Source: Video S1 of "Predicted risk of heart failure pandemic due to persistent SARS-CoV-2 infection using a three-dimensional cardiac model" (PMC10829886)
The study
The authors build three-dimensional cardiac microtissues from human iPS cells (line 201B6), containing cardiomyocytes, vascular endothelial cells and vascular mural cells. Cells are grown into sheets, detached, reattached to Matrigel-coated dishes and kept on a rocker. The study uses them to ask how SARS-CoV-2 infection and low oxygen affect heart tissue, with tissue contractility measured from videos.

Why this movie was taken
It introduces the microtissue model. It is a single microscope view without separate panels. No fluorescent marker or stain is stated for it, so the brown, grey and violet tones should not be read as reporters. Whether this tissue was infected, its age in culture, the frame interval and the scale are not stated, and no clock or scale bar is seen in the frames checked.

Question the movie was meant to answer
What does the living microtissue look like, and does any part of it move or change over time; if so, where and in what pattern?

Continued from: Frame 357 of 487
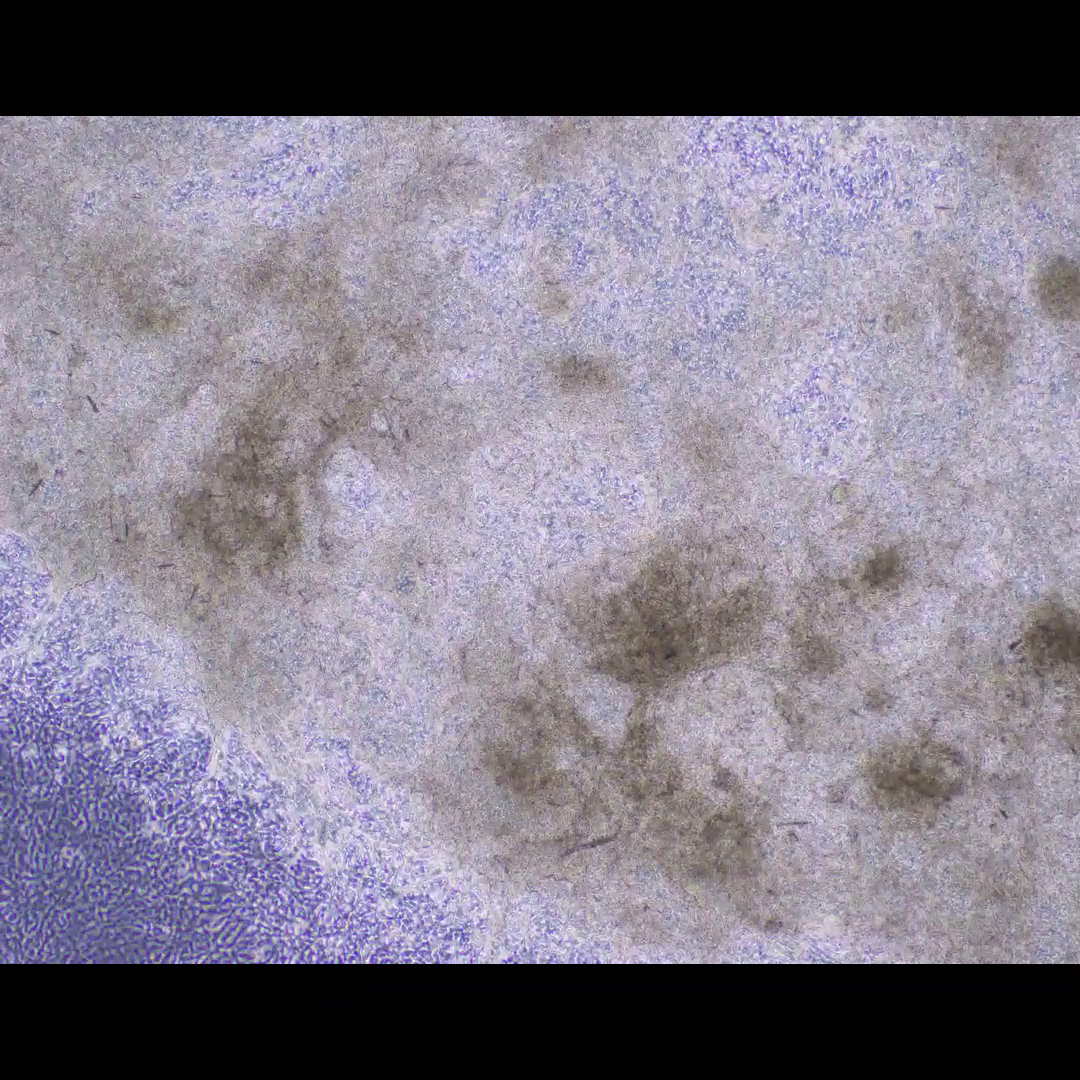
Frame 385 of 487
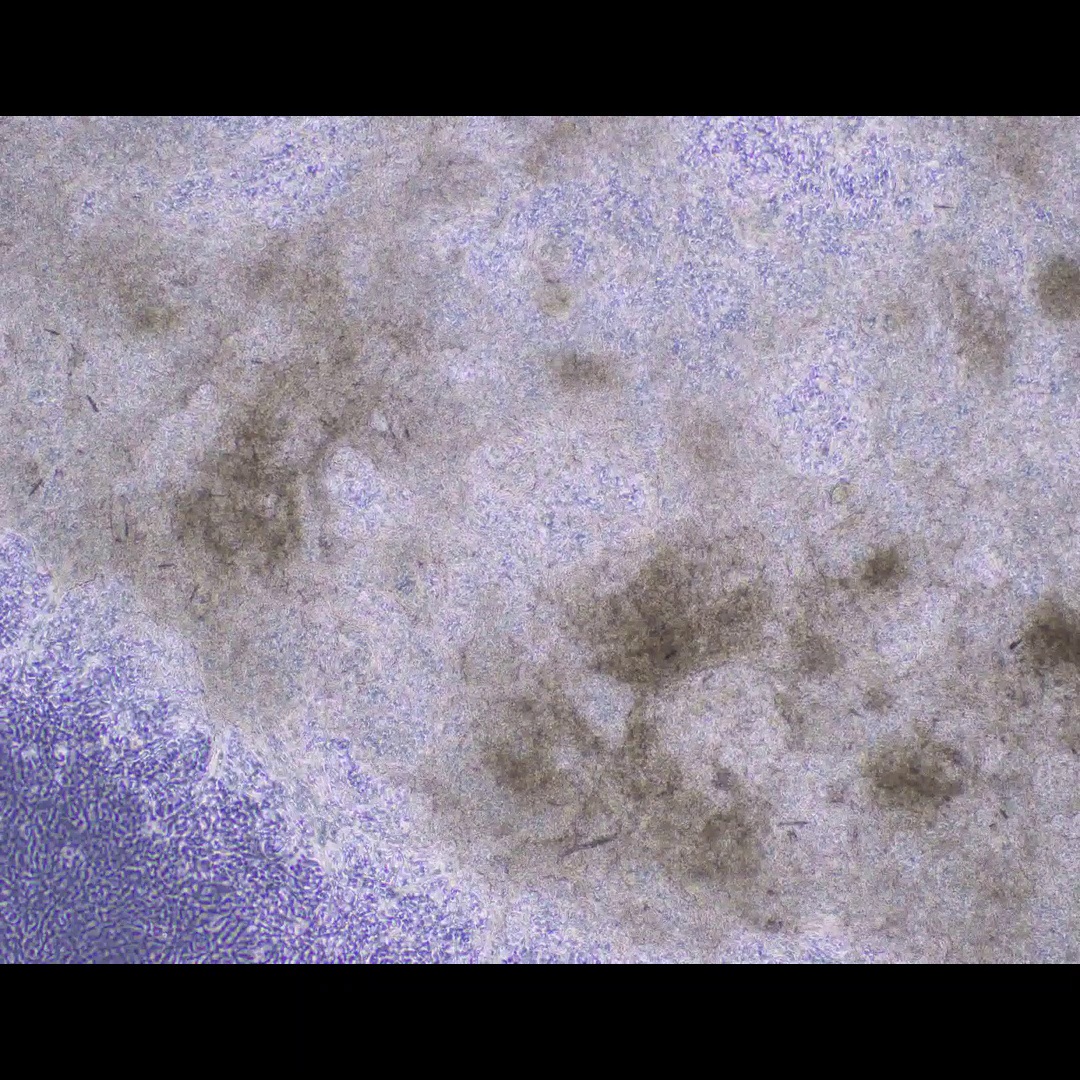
The tissue rests for nearly all of this interval and starts another beat at its very end. Every structure holds its resting position through frame 383. At frames 384 and 385 the tissue around the rounded body and the isolated dense patch shifts away from the large dense cluster, in the direction of earlier beats. The lower patches, the ring-shaped profile and the flank's border have hardly moved yet. The shift is small but well above the resting variation.

The onset comes about 61 frames after the late one, so the tissue has returned to its usual cycle. It begins in the region that has led earlier beats, which fits cardiomyocytes being activated in a fixed order. If so, the rest of the sheet should follow within a few frames, as coupled cells fire and as the first cells pull on their neighbours.

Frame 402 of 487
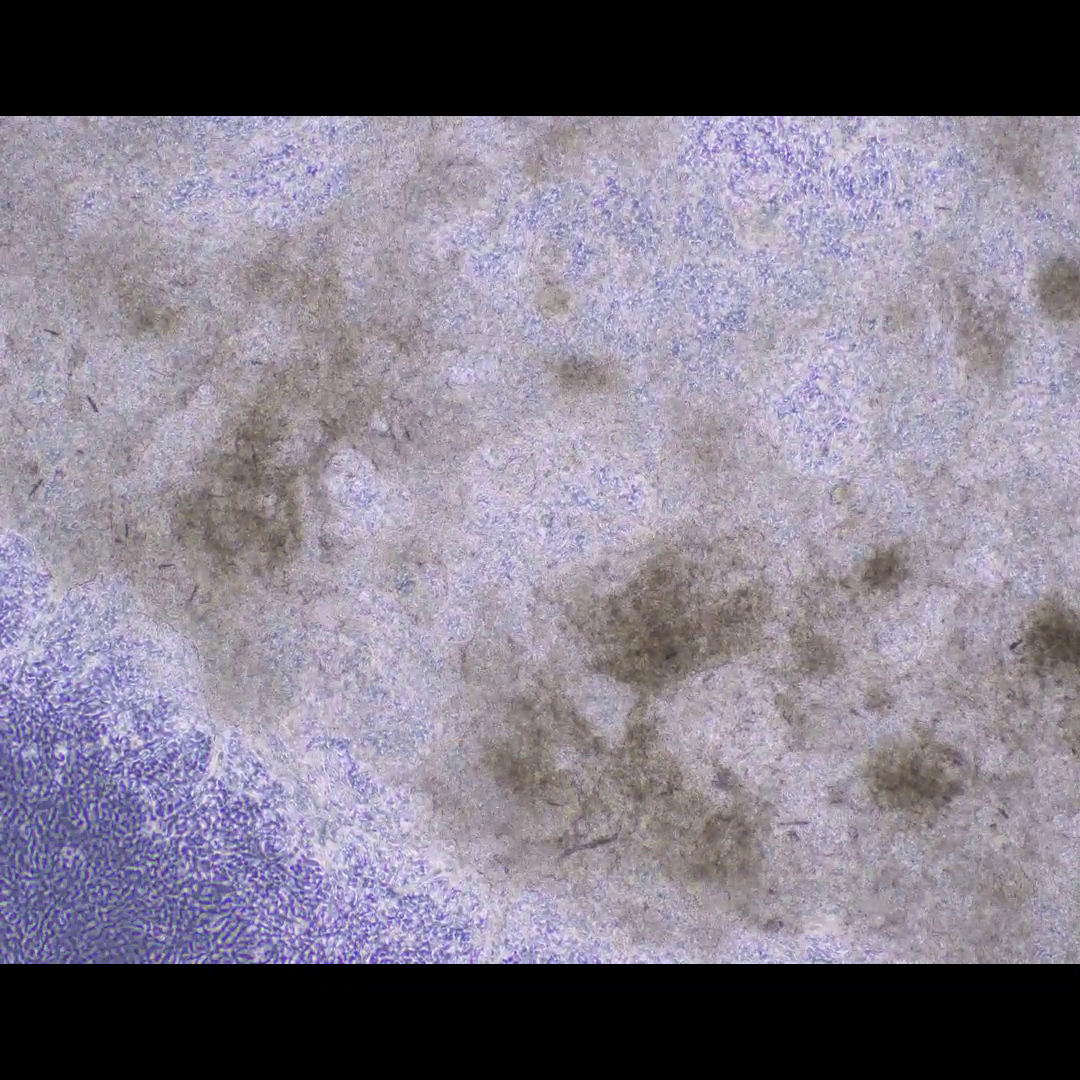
The contraction spreads across the sheet and largely relaxes. By frame 388 nearly all of the tissue is displaced, with the rounded body and the isolated dense patch pulled away from the large dense cluster, the cluster and the ring-shaped profile following, and the flank's border drawn inward. Around frame 393 body and patch pass their resting positions and swing toward the cluster, which is later shortening in the middle of the sheet and not yet rest. By frame 402 only a small displacement remains.

The previous long cycle therefore looks like beat-to-beat variation rather than progressive slowing of the pacemaker. The recovery follows the same course as before, fitting cardiomyocytes that clear calcium and release their cross-bridges while stretched matrix and neighbours restore the tissue. The large dense cluster again lengthens slightly while tissue around it shortens, so it is probably carried and stretched by its neighbours. The next beat should start around frames 444 to 450.

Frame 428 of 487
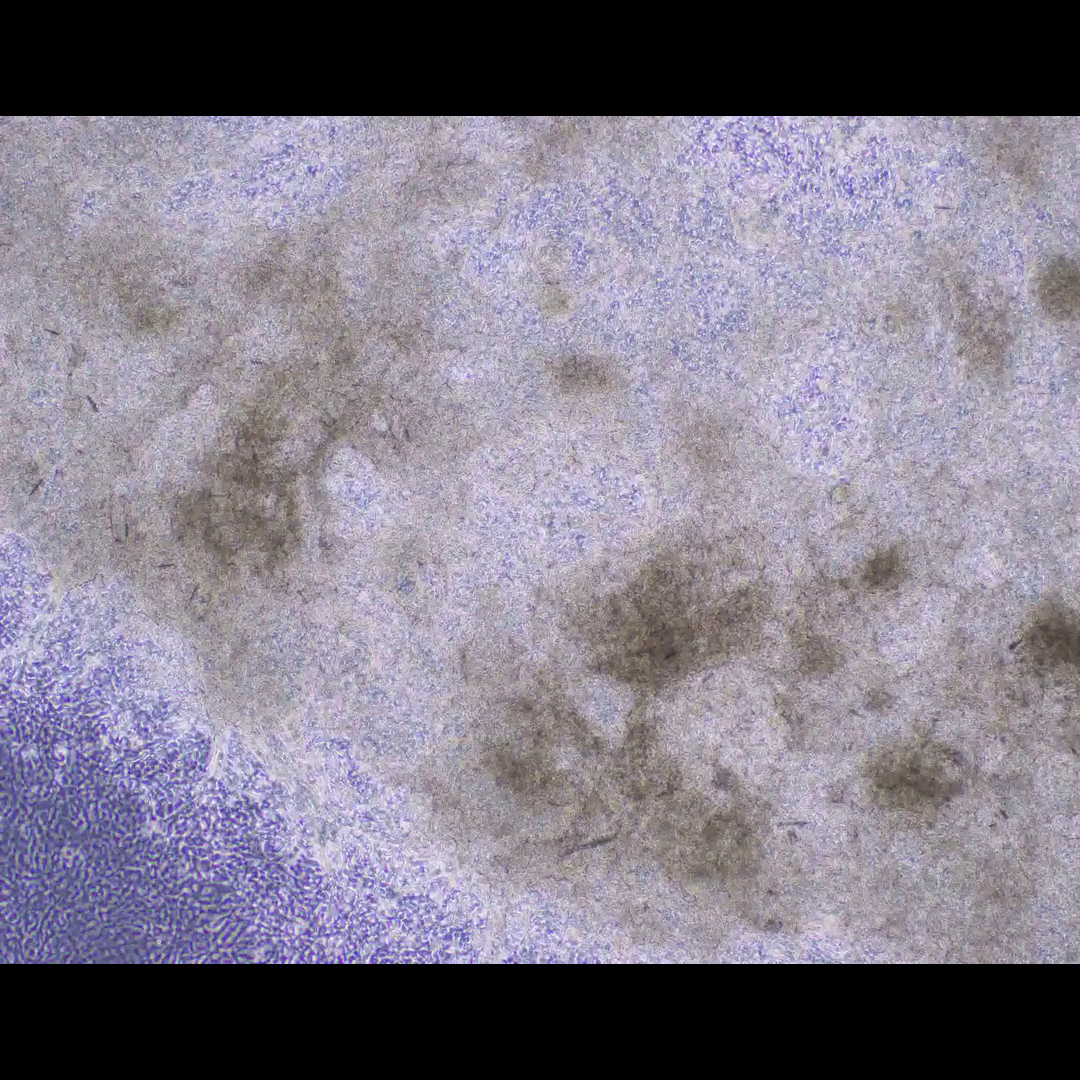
The tissue finishes relaxing and then rests. A small displacement left across the sheet at frame 402 is gone within about five frames. From then on the rounded body, the isolated dense patch, the dense clusters and the flank's border hold their positions through frame 428. Grain sharpens and softens in the dense patches without displacement, so compression explains it better than shortening.

No extra twitch closely follows the last beat anywhere in the sheet. In cardiomyocytes generally, poorly controlled calcium release can trigger such early afterbeats. Their absence gives no hint of that, although voltage and calcium are not visible. The driving cells are probably in diastole, with calcium back in their stores and their pacemaker potential rising slowly. The pause fits the usual cycle of about sixty frames but ends before the next beat is due, so it does not test it.

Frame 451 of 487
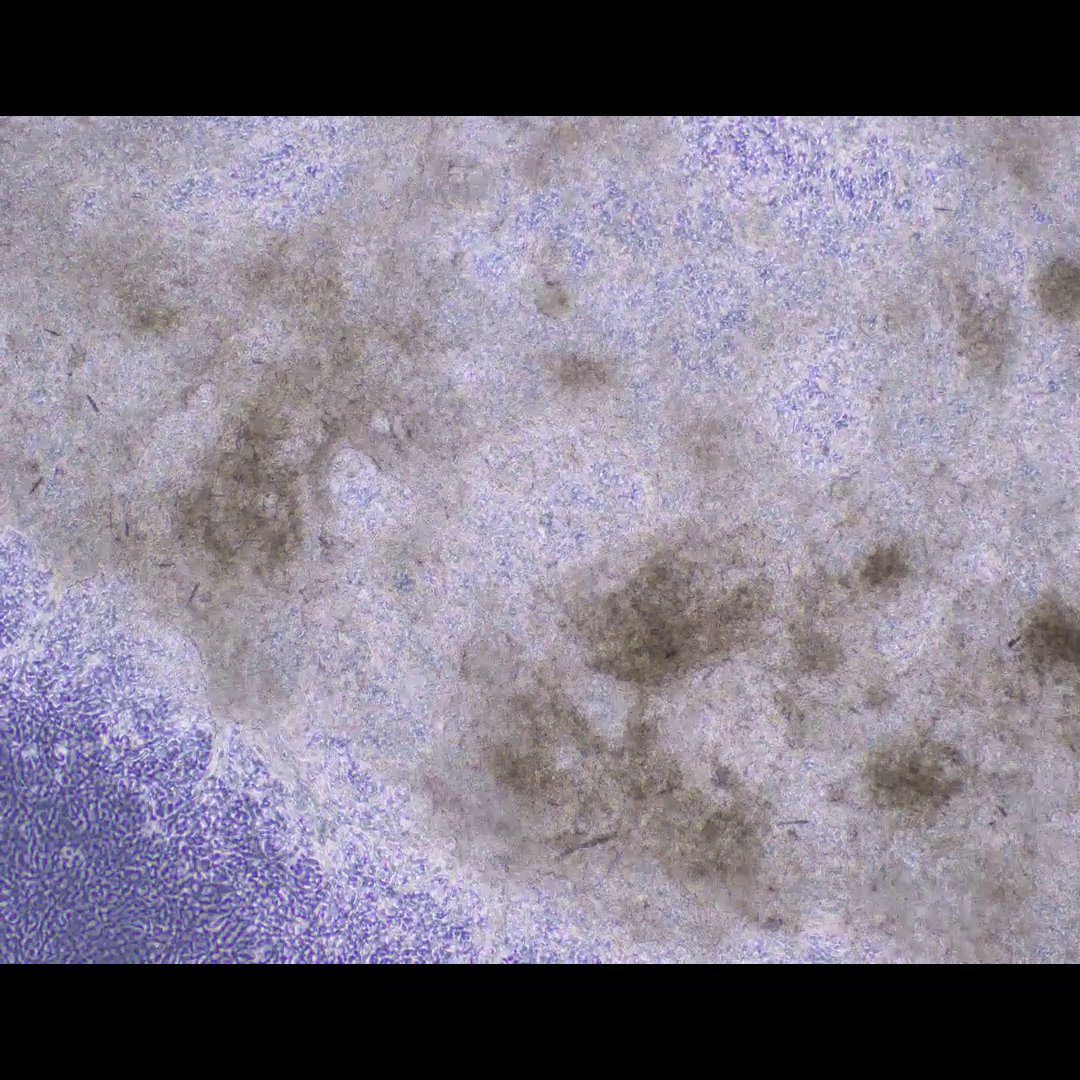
The tissue starts another beat on schedule. It stays at rest until about frame 446. At frame 447 the tissue around the rounded body and the isolated dense patch shifts away from the large dense cluster. By frame 451 nearly the whole sheet is displaced, including the cluster and the ring-shaped profile beyond it, and the flank's border is drawn inward. The softer grain at that moment is compression of moving tissue; the shared displacement itself is clear. The flank's interior stays still.

About 63 frames separate this onset from the previous one, close to the usual cycle, so a steady pacemaker with one unusually late beat remains the best description. The contraction again leads near the rounded body and reaches the lower patches within a few frames, so cardiomyocytes are probably activated, and neighbours pulled, in the same order as before.

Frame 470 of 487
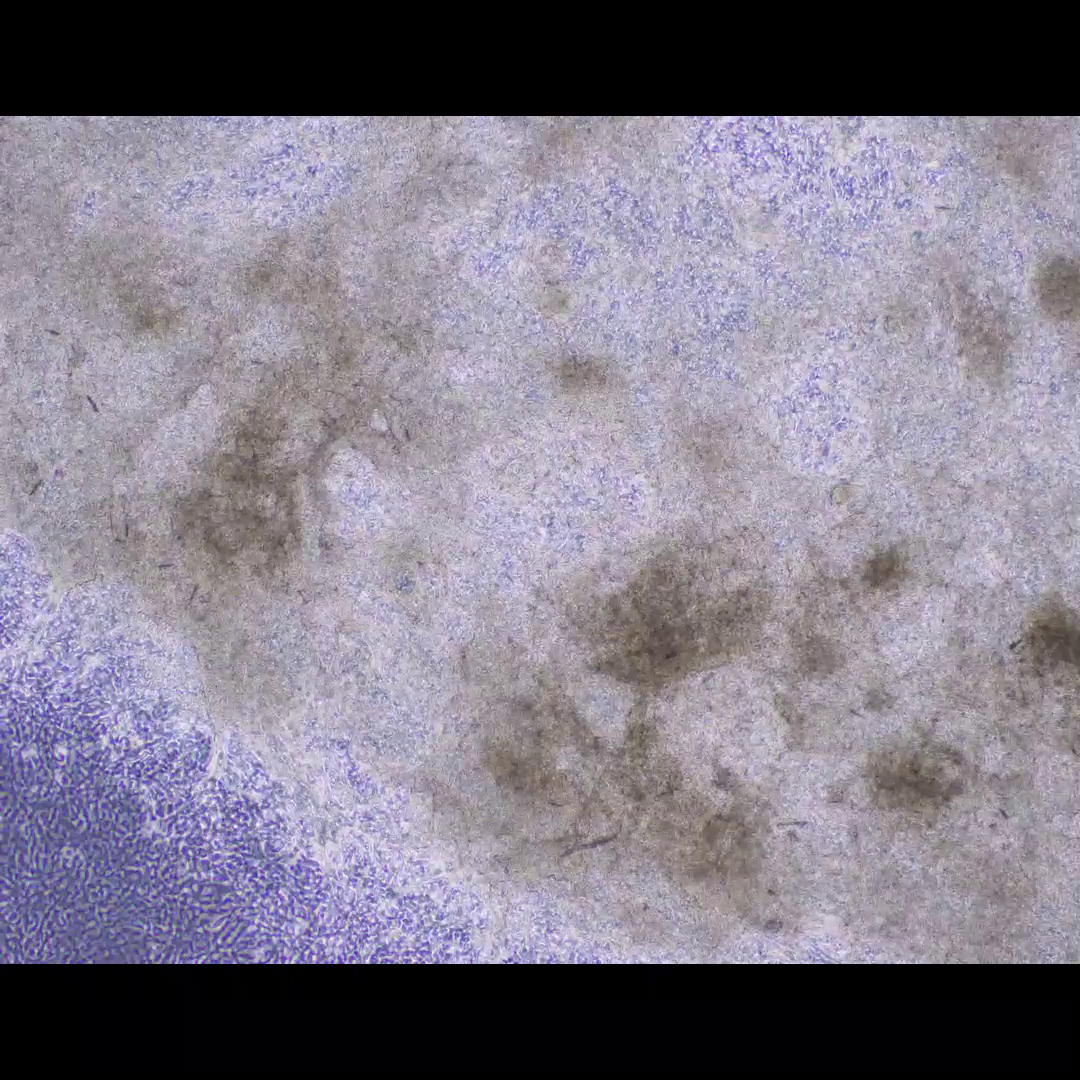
The tissue completes the beat and returns to rest. The sheet is still contracted at frame 454. The rounded body and the isolated dense patch then swing past rest toward the large dense cluster, around frames 456 to 461, and everything settles by about frame 466. The flank's border relaxes outward with the sheet. The body's outline fades near frame 461 as the tissue moves back, so compression accompanies the motion and does not replace it.

This beat is as large as the earlier ones, so contraction strength, as far as displacement can show it, is not declining. No second twitch follows. The driving cardiomyocytes have probably cleared most of their calcium and entered another long diastole. At about sixty frames per cycle the next beat would come after the movie ends, so the remaining frames should stay quiet; a pull there would mean an early beat.

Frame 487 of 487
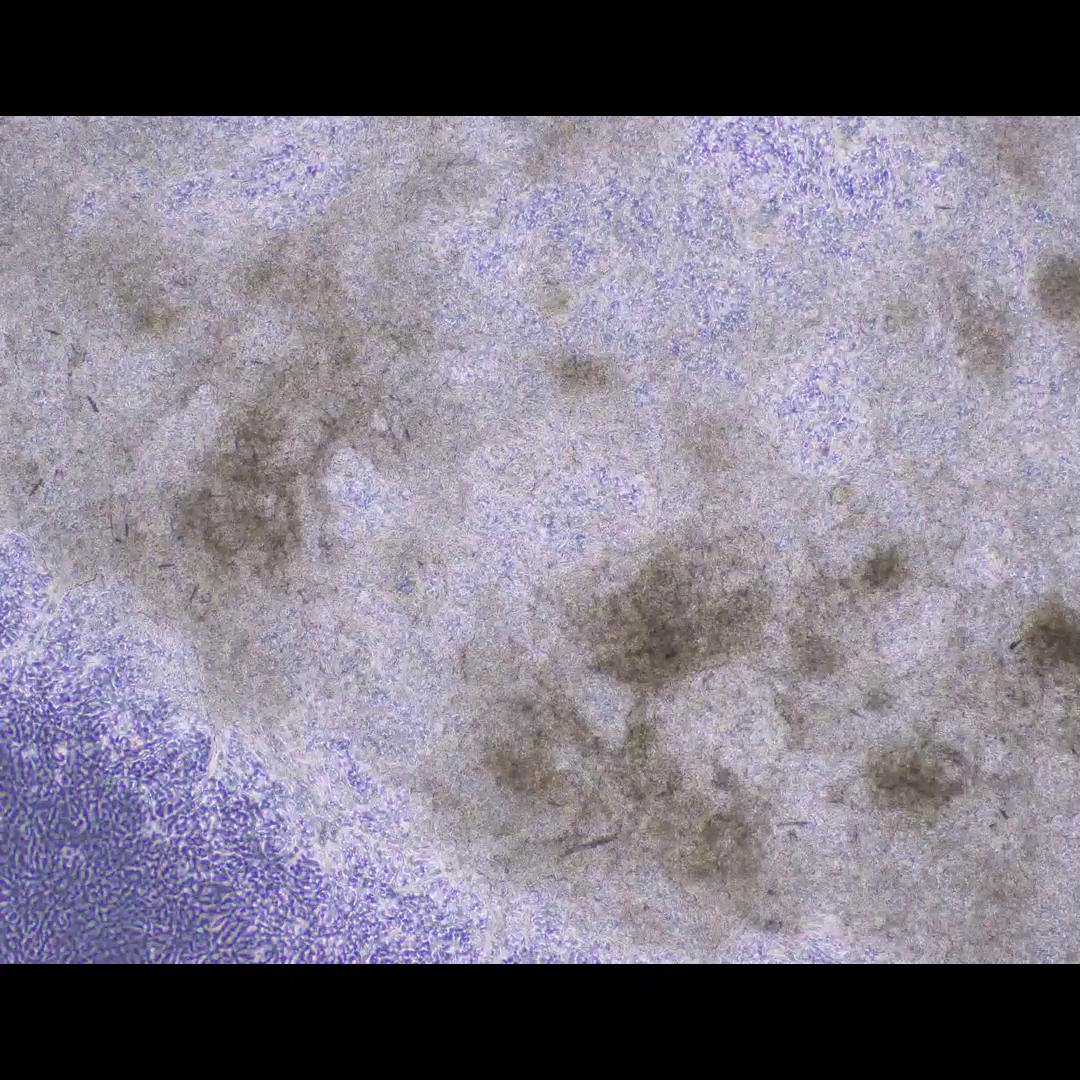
The tissue ends the movie at rest. The rounded body, the isolated dense patch, the large dense cluster and the flank's border hold their positions from frame 470 to 487. No early beat appears, as the cycle of about sixty frames predicted, so the driving cardiomyocytes are probably still in diastole.

Across the whole movie the sheet contracts eight times, each time with nearly the same size and order and full recoil, and with one cycle clearly late. That pattern fits regular spontaneous beating by coupled cardiomyocytes better than migration or compaction. The tissue around and beyond the rounded body shortens first, and the middle of the sheet between the main dense clusters shortens later. The large dense cluster is stretched slightly and so probably carried by its neighbours. Only the interior of the thinner flank stays still; it could lack cardiomyocytes, be uncoupled or be held isometric by Matrigel. Calcium or voltage imaging would separate these. Nothing here indicates whether the tissue was infected.

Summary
This engineered human heart tissue beats spontaneously and almost regularly as one coupled sheet, on a stable architecture. Eight beats start near frames 8, 69, 130, 189, 250, 323, 384 and 447. Intervals are 59 to 63 frames, except one of about 73. Each beat peaks 4 to 7 frames after it starts, is nearly over after 19 to 25 frames, and leaves a long rest. Mean displacement at the peak is almost the same in all eight, so none is weak.

Contraction is staggered. The tissue around and beyond the rounded body moves first and shortens most, by almost 4 per cent in area. Motion reaches the lower patches two to four frames later, and the paler tissue between the two largest dense clusters is briefly stretched, then shortens by almost 3 per cent. The rounded body and isolated dense patch are therefore pulled away from the large dense cluster first and swing past rest toward it before settling. In cardiomyocytes generally, an action potential triggers calcium release and sarcomere shortening; calcium re-uptake and elastic recoil then restore the tissue. That probably happens here, though voltage and calcium are not visible. The structures return to the same positions, with no lasting compaction, migration or detachment.

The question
The living tissue is a continuous, uneven layer of dense patches and thinner areas, bordered by a thinner zone of packed profiles (frame 1). Almost all of it moves, in repeated beats well seen near frames 13, 76, 256 and 328. The isolated patch moves furthest among the marked structures, about three times as far as the core of the large dense cluster. The border with the thinner flank is drawn toward the sheet at each beat, while the flank's interior stays still. Cell types, the pacemaker's location, the true beat rate and infection status remain unknown. Companion movies labelled mock and SARS-CoV-2 also show beating in their opening segments, so beating alone does not settle infection.

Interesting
1. One cycle lasts about 73 frames, yet the next returns to about 61 rather than shortening to compensate, and the late beat spreads in the usual order. That favours the same pacemaker firing late and resetting, over a one-off conduction delay from a steady source or a switch to another focus. My confidence is low to moderate, from a single event; uneven frame timing could mimic it, and most images are shown twice, so onsets are resolved only to about two frames. Long timestamped recordings with voltage imaging would test it.

2. The order of motion may not be the order of excitation. In iPS-derived cardiomyocyte sheets, excitation can cross in one direction while contraction starts at several sites, and some regions may be passively stretched (PMC7511828). Here the large dense cluster lengthens by about 1 per cent in every beat while its neighbours shorten, so it is probably carried by them. My confidence is moderate for the stretch, which is seen only in the plane of view, and low for its cause: few cardiomyocytes, weaker cells or stiffer tissue. Calcium imaging with a cardiomyocyte marker would separate these.

3. Displacement falls off sharply across the flank's border. The flank's interior may lack cardiomyocytes, be uncoupled, or contract isometrically on Matrigel. I cannot rank these. Troponin and connexin-43 staining, calcium imaging and traction-force measurement on a softer substrate would separate them.

